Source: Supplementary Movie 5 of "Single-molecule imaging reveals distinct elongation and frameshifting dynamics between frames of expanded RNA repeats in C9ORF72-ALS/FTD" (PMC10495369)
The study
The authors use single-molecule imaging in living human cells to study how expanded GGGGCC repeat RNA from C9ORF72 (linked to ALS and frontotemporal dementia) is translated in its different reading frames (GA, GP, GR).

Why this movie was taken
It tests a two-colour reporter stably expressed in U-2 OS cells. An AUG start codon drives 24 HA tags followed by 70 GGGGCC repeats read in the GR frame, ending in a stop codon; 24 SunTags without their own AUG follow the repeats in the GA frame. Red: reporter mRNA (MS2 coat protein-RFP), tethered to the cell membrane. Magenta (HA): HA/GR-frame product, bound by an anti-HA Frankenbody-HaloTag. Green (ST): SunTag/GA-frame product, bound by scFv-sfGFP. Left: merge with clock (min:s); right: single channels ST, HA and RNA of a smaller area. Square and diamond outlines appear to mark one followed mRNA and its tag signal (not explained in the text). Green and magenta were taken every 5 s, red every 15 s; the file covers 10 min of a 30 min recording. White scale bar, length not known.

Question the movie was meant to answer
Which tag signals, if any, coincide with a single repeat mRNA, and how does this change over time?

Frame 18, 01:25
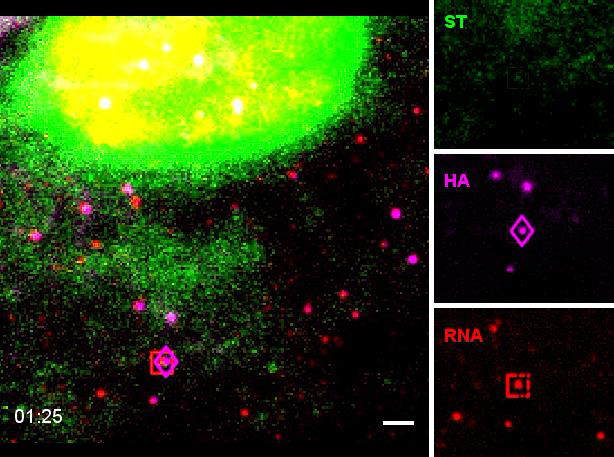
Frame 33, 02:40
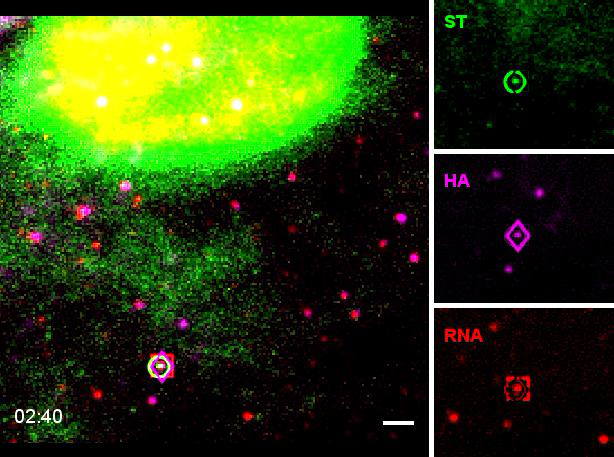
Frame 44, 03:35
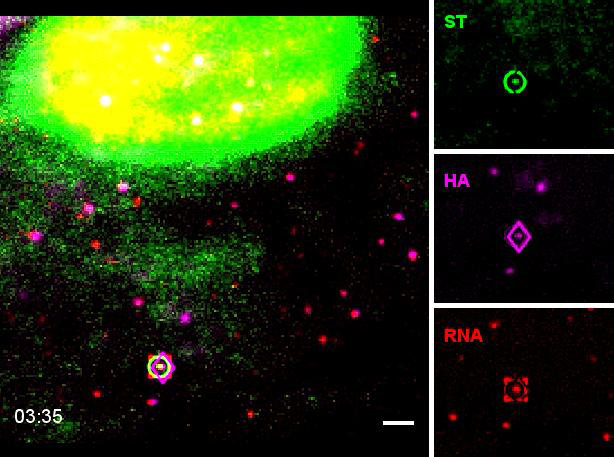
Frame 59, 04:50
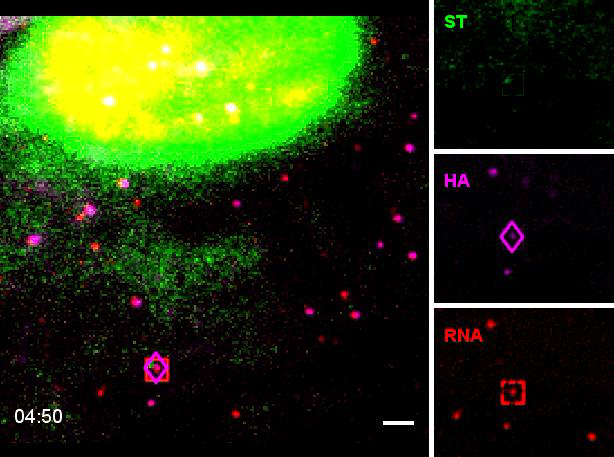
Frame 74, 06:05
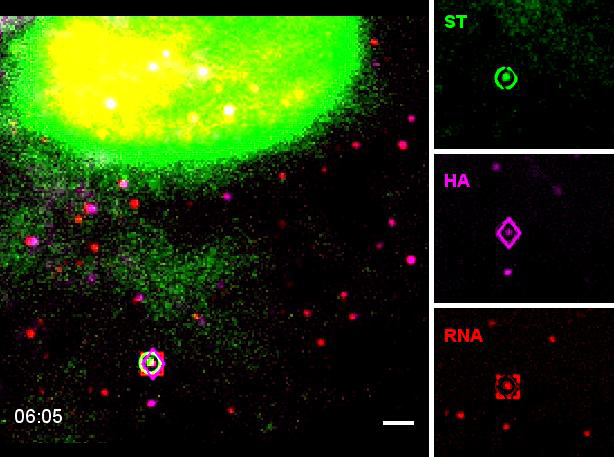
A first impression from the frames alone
HA does not fall when the GA chain leaves; it looks brighter. If the GA chain arose by frameshifting from the AUG-driven GR frame, it would carry the full HA array, so its release should remove HA and SunTag together. HA instead looks dimmer during the bout and larger or brighter at 07:20-07:40, after SunTag has gone. This could mean the GA chain carried no HA (independent initiation), that its HA was a small share of the total, that a slow GA ribosome was reducing HA-bearing ribosome traffic, or that overlapping colours hide HA in this rendering. The paired step is a per-molecule test of frameshifting that the notes only touch on.

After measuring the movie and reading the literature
HA signal does not fall when SunTag leaves
On one repeat mRNA (1 event), the main-frame signal was dimmer while the second-frame signal was present and rose, rather than fell, when that second signal vanished, but swings this large are common on other mRNAs in the same movie, so the event cannot show how the second frame was started.

This rests on one SunTag loss on one mRNA. The test that would settle its meaning, averaging raw HA over many aligned losses, cannot be run from these files.

A ribosome that starts at the AUG, makes the HA array and slips into the GA frame should carry HA and SunTag on one chain, so both should drop when it leaves. The first reader saw no HA fall, and that is correct in the displayed pixels. SunTag disappears between 07:05 and 07:10, in one frame. HA on the same mRNA rises in that frame, from 79 to 146 display units; the six-frame step, +53, is the largest in that trace (SD 22). HA was dimmer during the bout (about 110, against 168 before and 144 after).

The drawing is an unlikely cause: the diamond outline keeps constant brightness, bout frames without the ring are as dim, and simulated compression at ordinary quality does little, though harsh compression can dim a ringed spot.

Several measurements speak against giving the rise a biological meaning. Four of eight other HA spots have rises as large, and one rises at the same moment. The dimming over the whole bout is not significant against time-shifted windows (p = 0.08), HA and SunTag do not covary within the bout, and with three-frame windows the step is not extreme.

The readthrough reporter, where HA and SunTag share one frame, is the relevant control, but only one RNA-bound loss was usable. There SunTag fell by about 75% and HA by about 30%, with RNA steady. HA can therefore persist after a fused chain goes, presumably on other ribosomes. It did step down there, unlike here. So a missing fall on one mRNA neither rejects frameshifting nor shows independent initiation; and relief of a traffic block is possible but untested.

The paper already holds the same kind of evidence. Fig. 2e plots HA and SunTag for one mRNA; SunTag collapses while HA shows no lasting fall. The text does not comment. In the review file the authors say several ribosomes contribute HA and the shifted one cannot be identified. The closest earlier live frameshifting study could not be opened.

Verdict: observation confirmed for one event on display data. A minority HA share is the favoured reading (about 60%), independent initiation is undecided, and an overlay artefact is unlikely. Interest is modest.

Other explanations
1. GA chain without HA (independent initiation), about 20%. For: no HA fall in 1 of 1; SunTag-only events 3.9% and about 2% RAN in the bicistronic control, and since most mRNAs carry HA some RAN events would look double-positive (inference). Against: double-positive events are commoner (10.6%). The decisive test, aligned HA steps, cannot be run here; undecided.
2. Slow shifted ribosome lowers HA traffic, which recovers on its departure, about 12%. For: dim bout, drop soon after SunTag onset, rise at the frame of loss. Against: 1 event; p=0.08; r=-0.003; equal rises on 4 of 8 other spots; GA elongation is reported as fast as the control; a queue behind a stalled ribosome should hold HA chains (inference).
3. Overlay, codec or crosstalk, under 5%. Against: diamond outline constant (201.9-205.4); ring-free bout frames as dim; JPEG simulation at quality 75-90 shifts HA by at most about 9 units. Not fully excluded: at quality 50 with chroma subsampling, adding the ring lowered simulated HA from 128 to 110. 8 of 12 ring-free frames were dimmer than ring neighbours, the opposite of a ring effect, though four of them (59-62) include movement.
4. Focus, motion or bleaching as sole cause, under 8%. Against: RNA looks dimmer, not brighter, after the loss; the nearest HA spot rises only 22 (its SD 23). For: spot 'a' rises at the same boundary, and the RNA control is rough.

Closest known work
Nearest opened: PMC10495369 (source). Same reporter, Fig. 2e paired trace. Left as new: only the numbers for this one event and the single readthrough-site comparison.
PMC12911442 (2026 review, passages opened): lists Lyon 2019, Boersma 2019 and the source as multi-frame single-mRNA studies; nothing on a paired step in those passages.
PMC5764992 (Tabet 2018, passages opened): CUG initiation and frameshifting in C9ORF72 repeats, bulk; bears on mechanism only.
PMC9074717 (Lyon 2019): tried, not in the open collection, so its traces are unchecked. Boersma 2019 was searched for and not found.
PMC6610143 (HA frankenbody): search listing only.

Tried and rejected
Ring overlay, lossy colour coding, bleaching and focus as sole causes, with the residual doubts listed under rivals. Movie 4: an automated list gave 29 candidate SunTag losses; many lie on the drawn white box. Seven were viewed: at one, all colours including RNA vanish together; others are particles off the RNA or that fade together or return; only (264,117) kept a steady RNA spot. In several of the rejected ones HA fell with SunTag, as in a check. Movie 6: no clean loss. Calibrating one HA array was not attempted (saturation).

